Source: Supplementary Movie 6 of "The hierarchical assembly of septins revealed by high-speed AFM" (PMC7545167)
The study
The authors use HS-AFM to image recombinant budding yeast septins, purified from E. coli, on flat supports in buffer. The basic unit is a rod of eight subunits (Cdc11-Cdc12-Cdc3-Cdc10-Cdc10-Cdc3-Cdc12-Cdc11), about 32 nm long, which can join into filaments. They vary salt, pH and septin concentration, and test rods with C-terminal extensions (CTEs) removed.

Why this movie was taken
It belongs to the comparison of CTE deletion mutants with wild type. The text cites Movies 6 and 7 together for Cdc11-ΔCTE septins, in which Cdc11 lacks its CTE; how the two differ is not stated. No cells and no fluorescent label are used: the image is a topographic map from a scanning tip, in a single panel of 15 frames, with brighter presumably meaning higher. The support is probably mica. Exact buffer, frame interval and scale are not given, and the frames shown carry no clock or scale bar.

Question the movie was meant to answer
How are filaments made with Cdc11-ΔCTE septins arranged on the surface, and how do they behave during repeated scanning?

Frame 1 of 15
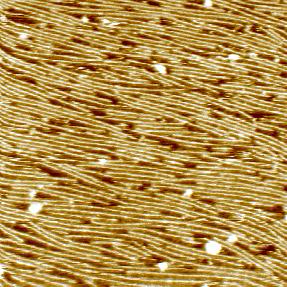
Cdc11-ΔCTE septins have assembled into a nearly continuous sheet of long, roughly parallel filaments on the support. Each octameric rod carries Cdc11 at both ends, and rods polymerize when Cdc11 of one meets Cdc11 of the next. The C-terminal extensions project sideways from the rod, and in other work those of Cdc3 and Cdc12 form coiled coils that help pair filaments (PMC7849910), while Cdc11's adds little to the Cdc11-Cdc11 junction (PMC4653696). Removing only Cdc11's extension therefore tests whether it matters for end-to-end joining, lateral spacing or stability on the surface.

Continuous ridges, probably many rods long, show that end-to-end joining survives the truncation. The filaments share one main direction but bend gently, and groups meet at shallow angles where some converge or seem to end; at one such boundary in mid-sheet a short piece already stands across the others. Dense packing of semi-flexible polymers could produce the alignment without specific cross-links, but the filaments also run within about 10° of the tip's fast-scan direction, so earlier sweeping by the tip, or the support itself, could have oriented them. Low slots lying along the filaments are probably gaps in the layer, and the tall blobs may be aggregates or material lying on top.

Tip broadening prevents me from telling single filaments from tight pairs, and one frame cannot show mobility. The later scans can test whether the gaps fill, shift or widen, and whether filaments slide, break or detach, perhaps helped by the tip.

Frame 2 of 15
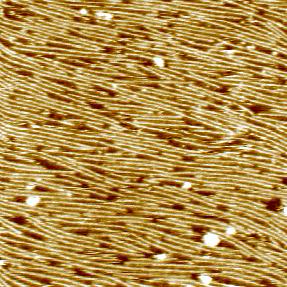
The Cdc11-ΔCTE sheet keeps its overall order through another scan, but filaments rearrange locally around the gaps. The largest blobs, most slots and the neighbouring ridges move together by the same small amount, so that shift is stage or scanner drift, not filament sliding. Most filaments therefore hold their places, probably through surface adhesion and crowding by their neighbours.

Two gaps change beyond the drift. One slot opens into a broader, rounder hole, while another, near the largest blob, becomes partly occupied by low, irregular material. Elsewhere, where short segments and gaps interrupted the layer, several filaments now curve together across the region. Filaments with free ends or missing neighbours are probably least constrained, so they can bend, shift or exchange rods there. Tip pushing could cause the same changes, and two scans cannot separate rod loss from sideways displacement.

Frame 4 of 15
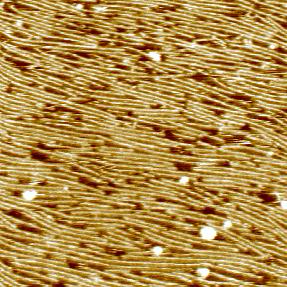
The Cdc11-ΔCTE layer is turning over locally: many gaps open and close over single scans while the long-range filament alignment persists. After allowing for continued drift, the gap beside the largest blob survives one more scan and is then mostly reoccupied by filament. A narrow slot near a smaller blob widens into a compact hole at the same time. On the opposite side of the field, a slot first lengthens along the filaments, then part of it refills, so loss of occupancy there is at least partly reversible. Not every defect is brief: the rounder hole that opened one scan into the movie keeps much the same size through both scans.

The group of filaments that curved together does not last. Gaps appear alongside it, and it gives way to shorter segments, with streaks in one gap that suggest loosely held material moving under the tip. Bent filaments with few neighbours are probably easier to break or displace.

Refilling could come from septins binding from solution or from neighbouring filaments shifting sideways or lengthwise. Without a scale, I cannot tell whether gaps match single rods. Tip force remains a possible driver, but these scans show no sheet-wide stripping.

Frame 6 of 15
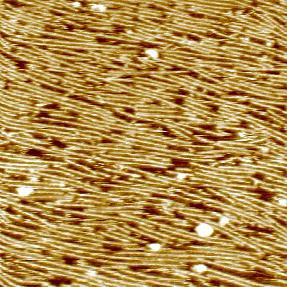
The Cdc11-ΔCTE filaments keep exchanging position or material, and not only at the gaps: closely packed stretches far from any hole also resemble the first scan less and less, so the sheet as a whole is slowly rearranging. In the middle of the sheet, short gaps that have lain along one boundary since the start join into a long, oblique, interrupted seam that is still present one scan later. The short piece that stood across this boundary tilts, then is lost from view. The seam runs close to the filament axis, where groups of filaments meet at shallow angles. Losing a rod would leave its neighbours with exposed Cdc11 ends and one fewer end-to-end contact, so loss might spread lengthwise. Filaments parting sideways could look the same.

Other gaps remain reversible. Beside the largest blob, a wedge-shaped gap reopens and then largely refills, while the gap next to it narrows and reopens as a longer slot. The hole near the smaller blob is partly bridged, then becomes compact again, with a new slot beside it. A pair of oblique segments also appears beside an upper blob and stays for both scans. This back-and-forth suggests weakly held segments, whether exchanging with solution, shifting or being pushed by the tip. Most of the sheet stays aligned, so Cdc11's extension is not required to maintain that order here.

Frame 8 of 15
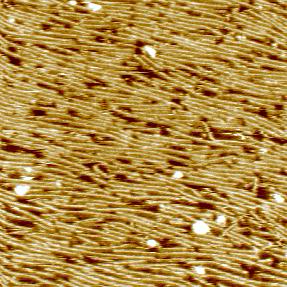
Longer Cdc11-ΔCTE segments now lie out of register with the sheet, mostly at gaps, and for the first time the overall alignment drops slightly. One crosses the broad gap in the middle of the sheet steeply, another stands almost perpendicular beside a hole, and several cross near the largest blob. At the upper blob, a second oblique group forms below it one scan earlier, opposite the pair already there. Their placement supports crowding as one source of alignment: a filament piece without close neighbours can probably pivot while still holding together as a rod or short chain. Pieces landing from solution, or fragments dragged by the tip, would look similar; the tip displaces septin filaments in AFM of the fly protein (PMC8099429).

Gap turnover continues. Two neighbouring gaps merge into a hole spanning several filaments, then mostly refill within a scan, while a new hole beside a lower blob becomes irregular and partly occupied. The oblique seam closes along one part but persists along another, so loss is not simply spreading lengthwise. Most filaments still share their original direction, and the sheet remains largely intact.

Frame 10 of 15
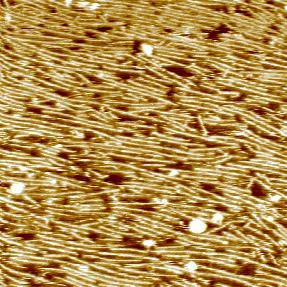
Misoriented Cdc11-ΔCTE segments are proving stable: the steep piece across the mid-sheet gap keeps its place through both scans, so it is probably held by the support or by contacts at its ends. Between the largest blob and the sheet edge, tilted pieces now lie side by side as a small domain. Short filaments therefore seem to align with whatever neighbours they have, which fits packing as a source of order without excluding weak lateral contacts.

Loss and refilling continue unevenly. Near the upper edge, filaments give way to an irregular hole several filaments wide, mostly in the second scan. One hole near the centre widens over both scans, and the long-lived hole beside the formerly perpendicular segment persists with tilted pieces along its rim. The gap below the upper blob fills with oblique filaments, then a spindle-shaped hole opens nearby. The seam breaks into scattered gaps, so even a boundary that had lasted several scans can dissolve. Ridges look more separated, but sharpness varies within each scan, so this probably reflects tip conditions rather than wider filament spacing.

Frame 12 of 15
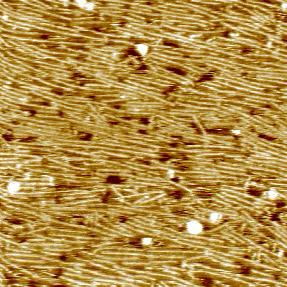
The Cdc11-ΔCTE sheet repairs several defects over these two scans while opening others, so coverage is still turning over rather than steadily eroding. The irregular hole near the upper edge, several filaments wide, shrinks in the first scan and is mostly bridged by aligned filaments in the second. The hole beside the formerly perpendicular segment, nearly constant for many scans, also shrinks to about half. The spindle-shaped hole narrows but persists, and new gaps open beside it. Filaments close the gap at the upper blob, then give way to a larger, disordered opening one scan later. The layer looks denser overall, but ridge contrast also dropped, so I would not infer net binding.

The steep mid-sheet segment still holds its place, which strengthens the case for firm anchoring. Below the persistent central hole, short segments now cross at several angles; filaments there probably broke or pivoted, although newly landed pieces are possible. A lower blob shrinks and nearly disappears, leaving filaments where it stood, so it was probably loosely attached material on the layer, perhaps removed by the tip.

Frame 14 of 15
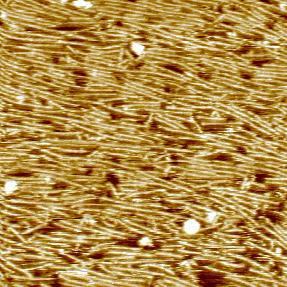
The Cdc11-ΔCTE sheet still exchanges filaments locally, but a hole near its lower edge now grows to several filaments wide, mostly in the last scan. Rods at its rim probably lost neighbours and end contacts together, and tip force could have helped. Refilling continues elsewhere: the disordered opening at the upper blob lasts one scan, then is mostly covered by oblique filaments, while a gap beside the largest blob opens and narrows again.

A new lens-shaped gap has filaments curving around both sides, so there filaments probably parted sideways as well as, or instead of, losing rods. Below the central hole, most crossing segments give way to better-aligned filaments, though a steep one remains at the rim. The anchored mid-sheet segment persists while aligned pieces fill much of its gap in the first scan and part of it reopens in the second, so its neighbours exchange while it stays. A blob near the right-hand gaps flattens, then disappears, again suggesting loosely attached material. Stronger ridge contrast limits any judgement of net loss.

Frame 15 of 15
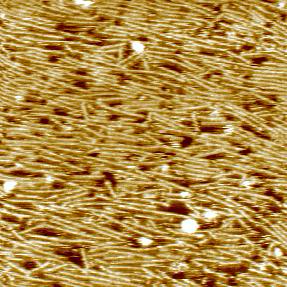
The Cdc11-ΔCTE sheet recovers even from its largest defect: the wide hole near the lower edge is mostly crossed by aligned filaments one scan later, leaving smaller gaps, so its growth was not the start of wholesale stripping. Meanwhile, filaments clear a slot beside the largest blob into a hole several filaments wide, and small gaps near the lower left become a wedge-shaped hole, almost as large as the one that closed, with a steep segment along its edge. Refilling within one scan could reflect rods binding from solution or neighbours shifting in, with the tip perhaps driving both loss and movement.

The steep segment at the central hole's rim persists, and the steep piece at the end of the mid-sheet slot still stands in the same place and at much the same length. Another now crosses a previously aligned region, so misorientation is not confined to large holes. Little of the first scan's filament-by-filament pattern survives, even in closely packed stretches, although the blobs have barely moved relative to one another. Through the final scan, the truncated septins keep long filaments and shared alignment while the individual filaments are largely replaced or shifted. Whether Cdc11's extension normally limits this mobility needs wild type under matched scanning.

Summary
Septin octamers join end to end through Cdc11, and Cdc11-ΔCTE rods still build a nearly continuous sheet of long, roughly parallel filaments (frame 1). Most filaments hold their places from one scan to the next, probably through surface adhesion and crowding, but small changes add up: by frame 15 little of the first scan's filament-by-filament pattern remains, in closely packed stretches as well as near gaps. Gaps opened, merged and refilled from frame 2 onward, often within one scan, although one hole lasted with little change from frame 2 to frame 10. Gaps along an oblique mid-sheet boundary joined into a seam by frame 5 and scattered by frame 10. A few short pieces lay out of register early (frames 1–7); longer ones appeared in frame 8, when overall alignment began to drop. A steep mid-sheet piece kept its place from frame 8 to frame 15. Near the lower edge, filaments left a wide hole by frame 14 and mostly crossed it again in frame 15, while two other large holes opened. By the end, the sheet had more crossing segments than at the start, but kept its main direction and most of its coverage. Binding from solution, movement of neighbours and tip force could all contribute. Time is known only by frame number.

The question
Partly answered. The arrangement is clear: Cdc11-ΔCTE septins form a dense layer of long, mostly parallel, gently bent filaments (frame 1), and shared alignment survives to frame 15. Under repeated scanning, the layer is mobile throughout but not stripped: gaps open and refill (frames 2–15), filaments are gradually replaced or shifted, and misoriented segments accumulate (frames 8–15). Cdc11's extension is therefore not required for filament formation or alignment here, which fits other work finding little contribution of this extension to the Cdc11-Cdc11 junction (PMC4653696). The movie cannot show whether its loss changes pairing, spacing or stability, because scale, matched wild type and single-filament resolution are missing. It also cannot separate spontaneous exchange from tip-driven movement, and since the filaments lie within about 10° of the fast-scan direction, the tip may even have helped align them.

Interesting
1. Local order declines without obvious lasting loss of coverage: the share of the sheet lying more than 25° off the main direction stays below about 0.5% through frame 7 and is about 3% in frames 11–15. The companion Cdc11-ΔCTE movie (Movie 7) shows a similar decline under scanning. Filaments may be breaking and reannealing at new angles. Confidence is high for the change, low for the cause. Measure orientation and segment length over time at several tip forces, with an area left unscanned until the end.

2. Steep segments can persist while nearby gaps change (frames 8–15). They may bind the support tightly or be pinned at their ends. Confidence is high that a steep piece stays at the mid-sheet site, moderate that it is the same piece throughout, low about its anchoring. Track individual pieces while varying salt or support charge.

3. Wide holes can refill within one scan (frames 14–15), suggesting a nearby or soluble supply of rods. Confidence is high for refilling, low for its source. Wash out free septins and rescan; a fall in refilling would favour solution binding, whereas continued refilling would favour rearrangement within the layer.

